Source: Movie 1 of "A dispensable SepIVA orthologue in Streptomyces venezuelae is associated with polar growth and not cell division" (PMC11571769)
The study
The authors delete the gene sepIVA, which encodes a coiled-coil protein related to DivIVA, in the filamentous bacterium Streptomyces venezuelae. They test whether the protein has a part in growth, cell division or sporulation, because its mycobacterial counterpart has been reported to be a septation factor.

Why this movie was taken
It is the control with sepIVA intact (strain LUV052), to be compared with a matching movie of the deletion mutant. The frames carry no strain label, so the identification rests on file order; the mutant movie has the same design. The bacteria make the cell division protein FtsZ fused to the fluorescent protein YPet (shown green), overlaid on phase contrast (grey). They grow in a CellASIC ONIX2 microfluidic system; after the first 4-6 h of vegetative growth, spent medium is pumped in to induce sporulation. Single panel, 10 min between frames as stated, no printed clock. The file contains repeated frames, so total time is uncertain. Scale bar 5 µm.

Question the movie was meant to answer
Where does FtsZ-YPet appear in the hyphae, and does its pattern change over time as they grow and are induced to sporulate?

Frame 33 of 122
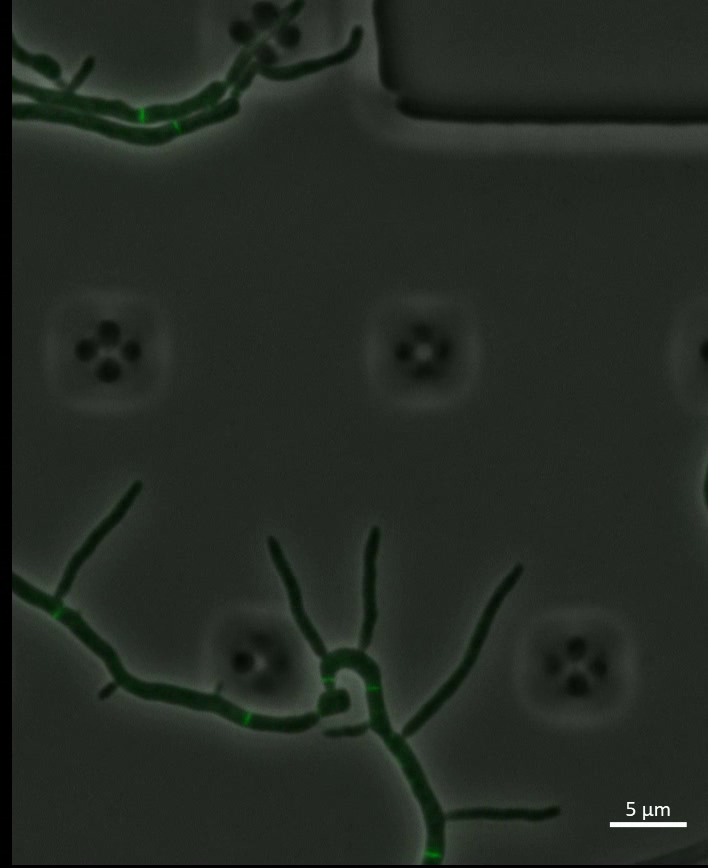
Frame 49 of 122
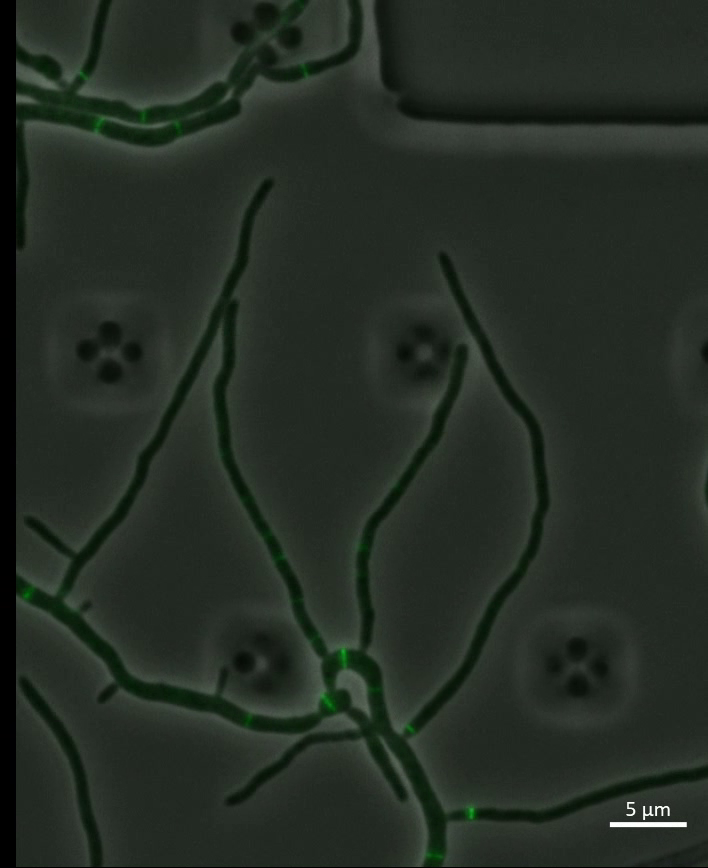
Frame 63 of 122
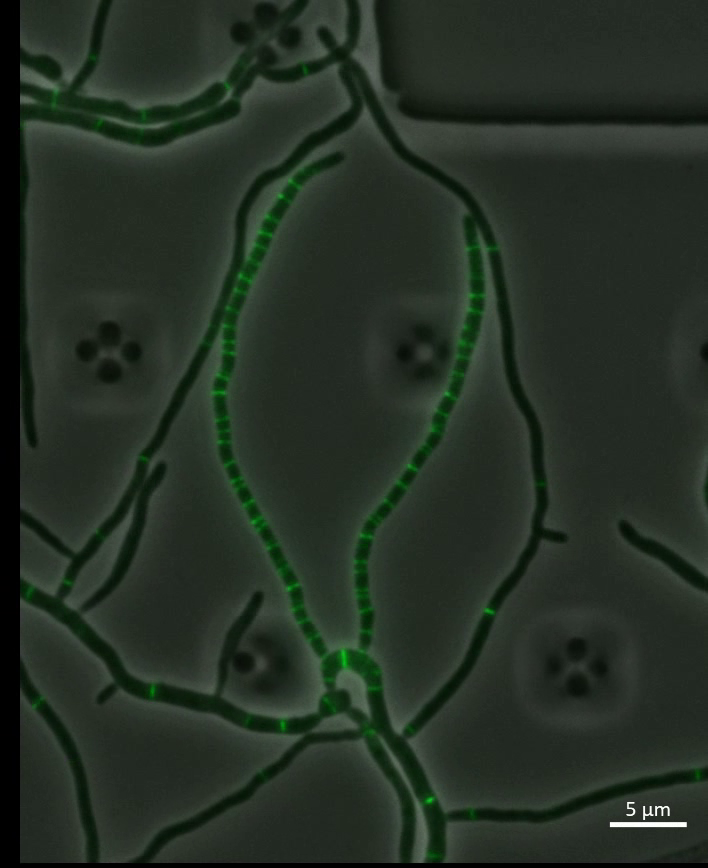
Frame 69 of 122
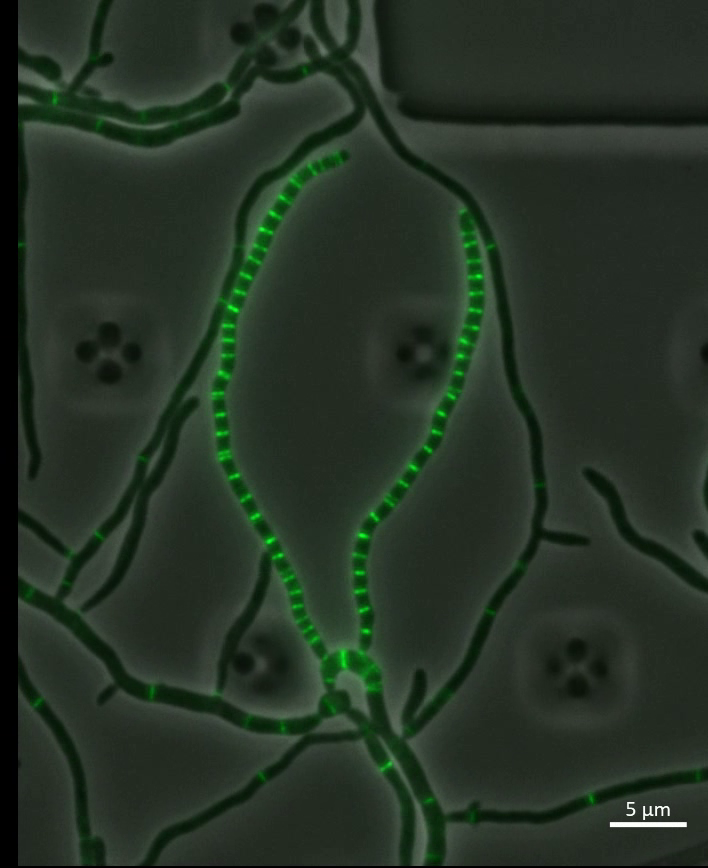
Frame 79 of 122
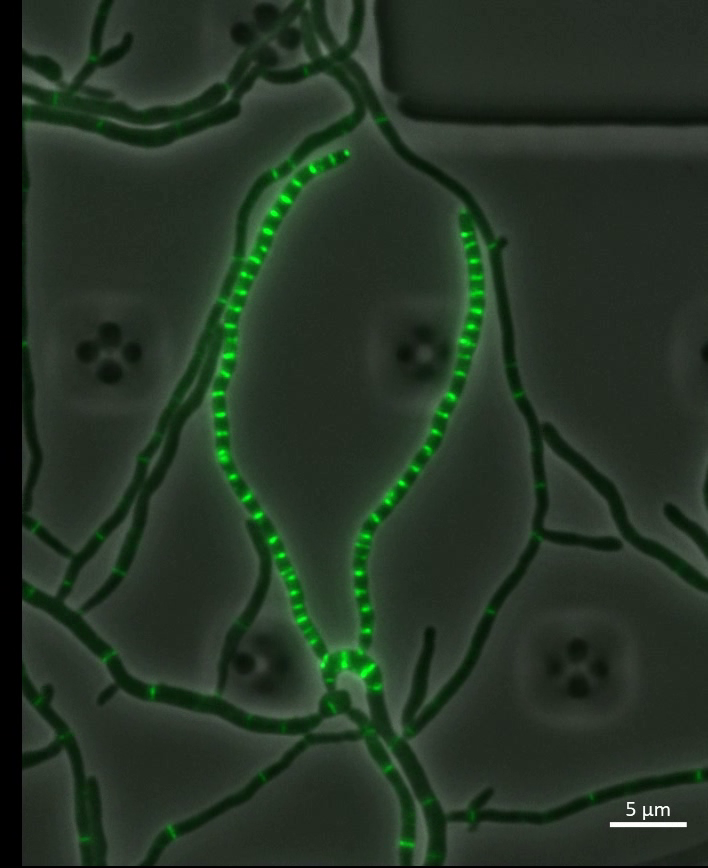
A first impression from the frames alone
The sporogenic domain ends about where the first vegetative Z-ring stood hours earlier. Seen: raised FtsZ-YPet fills the two branches and the arch of the hook, then stops on the descending limb close to where the first sharp ring sat in frames 7-17. The main stem and flanking branches beyond it keep isolated rings in the same medium. Known: vegetative cross-walls divide Streptomyces hyphae into multigenomic compartments. Inference: an early cross-wall may set the unit that later decides to sporulate, so the position of a vegetative septum would pre-pattern which branches become spores.

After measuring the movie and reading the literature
Old cross-wall sites can mark sporulation's limit
In one colony of a branching bacterium, the part that turned into spores ended sharply at two places where single division rings had formed hours earlier; in a second colony it ended at a newer ring, so old rings can mark the limit but do not always do so.

Two limits come first. Nothing in these movies stains the wall or tests exchange across it, so a closed cross-wall, and any deciding role for it, is untested. And in the one other movie that could test the claim, the spore-forming stretch did not end at an early ring.

Streptomyces hyphae are divided now and then by cross-walls, and later turn whole stretches into spores by laying down a ladder of FtsZ rings. The first reader noticed that the sporulating stretch seems to stop where the first single ring had stood. In this colony the pixels confirm it. The first ring sits at one fixed point of the hook from frame 4-6. From frame 54-56 diffuse FtsZ rises inside the hook and reaches about five times the stem level by frame 80, while the stem beyond the ring does not rise. The fall is a step within about 0.3 µm of the ring. The other end has its own earlier ring, at the neck by the spore body from frame 32-34, with a weaker step. Two control rings in the stem show none. Two limits of two thus lie at older rings; by chance this would be about 0.017, a figure flattered by choosing the site after seeing it.

The second FtsZ movie gives mixed evidence. The full ladder ends at a ring at the branch base formed only shortly before, at frame 52-54. Yet the germling segment between two early rings rises 1.3-1.4 fold from frame 60-62, and the hyphae outside do not; glare beside the far half had not changed by then. Small steps existed there before the rise, and later values near the branch are inflated by halo. In both movies one ring lies inside the sporulating stretch and limits nothing.

So over both colonies 2 of 3 limits are at early rings, and 2 rings inside the domains are no limits. The best reading is that some rings become cross-walls that keep FtsZ or its regulators within one unit. Whether the wall chooses the unit or only contains a choice made otherwise cannot be told.

The source paper does not report this. The principle is in print: Bush et al. 2022 describe ladders confined to the tip compartment, spreading when cross-walls are missing, and propose compartment-specific accumulation of developmental proteins. In S. coelicolor many cross-membranes let GFP pass. What is left as new is the tracing of one domain's limits to particular early rings: a new case of a known kind.

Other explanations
(1) The wall is a passive barrier and another cue (age, nutrients, position) picks the unit: as compatible as a deciding role; these movies cannot separate them. Neighbouring hyphae with their own rings did not sporulate in either movie.
(2) The limit is set late by the sporulation programme and met old rings by chance, about 20%. For: 1 of 3 limits is at a ring formed only shortly before the ladder (frame 52-54, diffuse rise in the branch from about frame 60-64), and both other limits come from one colony. Against: chance of both being within 5 px is 0.017 in the main movie (post hoc).
(3) Every single ring is a barrier, 5%. Against: 2 rings, the arch ring (from frame 45) and the ring at (540,705) in the second movie (from frame 44, peak 74 at frame 48, then weak), lie inside the domains with FtsZ rising on both sides and join the ladder. They may not have closed, or may be early sporulation rings.
(4) Artefact of display scaling, glare, focus or duplicates, under 5% for the main movie: the step lasts about 25 unique frames and is absent at control rings. Glare does affect the late levels in the second movie.

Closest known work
NEAREST: PMC8748795 (SepX, Nat Commun 2022; opened in passages). Same organism and reporter: wild-type ladders form in the tip compartment; without cross-walls Z-rings spread through the entire mycelium; the authors propose compartment-specific accumulation of developmental proteins. LEFT AS NEW: tracing two limits of one sporulating domain back to individual early germling rings, in a branched segment that includes part of the germ tube; and a partial FtsZ rise in a neighbouring segment of a second colony.
PMC4852455 (opened in passages): diffuse FtsZ-YPet rises about 33 min before Z-rings; same time course, no account of limits in the passages read.
PMC4909990 (opened in passages): FRAP in S. coelicolor, 71% of cross-membranes permeable to GFP, cross-walls called likely permeable; this goes against taking every ring as a barrier.
PMC4990651, PMC8262882: seen in search only.

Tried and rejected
Gradual decline across the old ring: rejected, flat beyond it. Step at any ring: rejected, 2 of 2 controls about 1.2. Unequal rise across the arch ring: not found, 1.07. My first dating of the germling rise in the second movie (frame 58) was too early by the 3-sd test, which gives frame 60-62, and my first late levels for the near half were partly halo. A gap in the ladder in the P2 kymograph was path misalignment. A left-hand limit as sharp as the right one: not shown, 2.35 against 4.8.

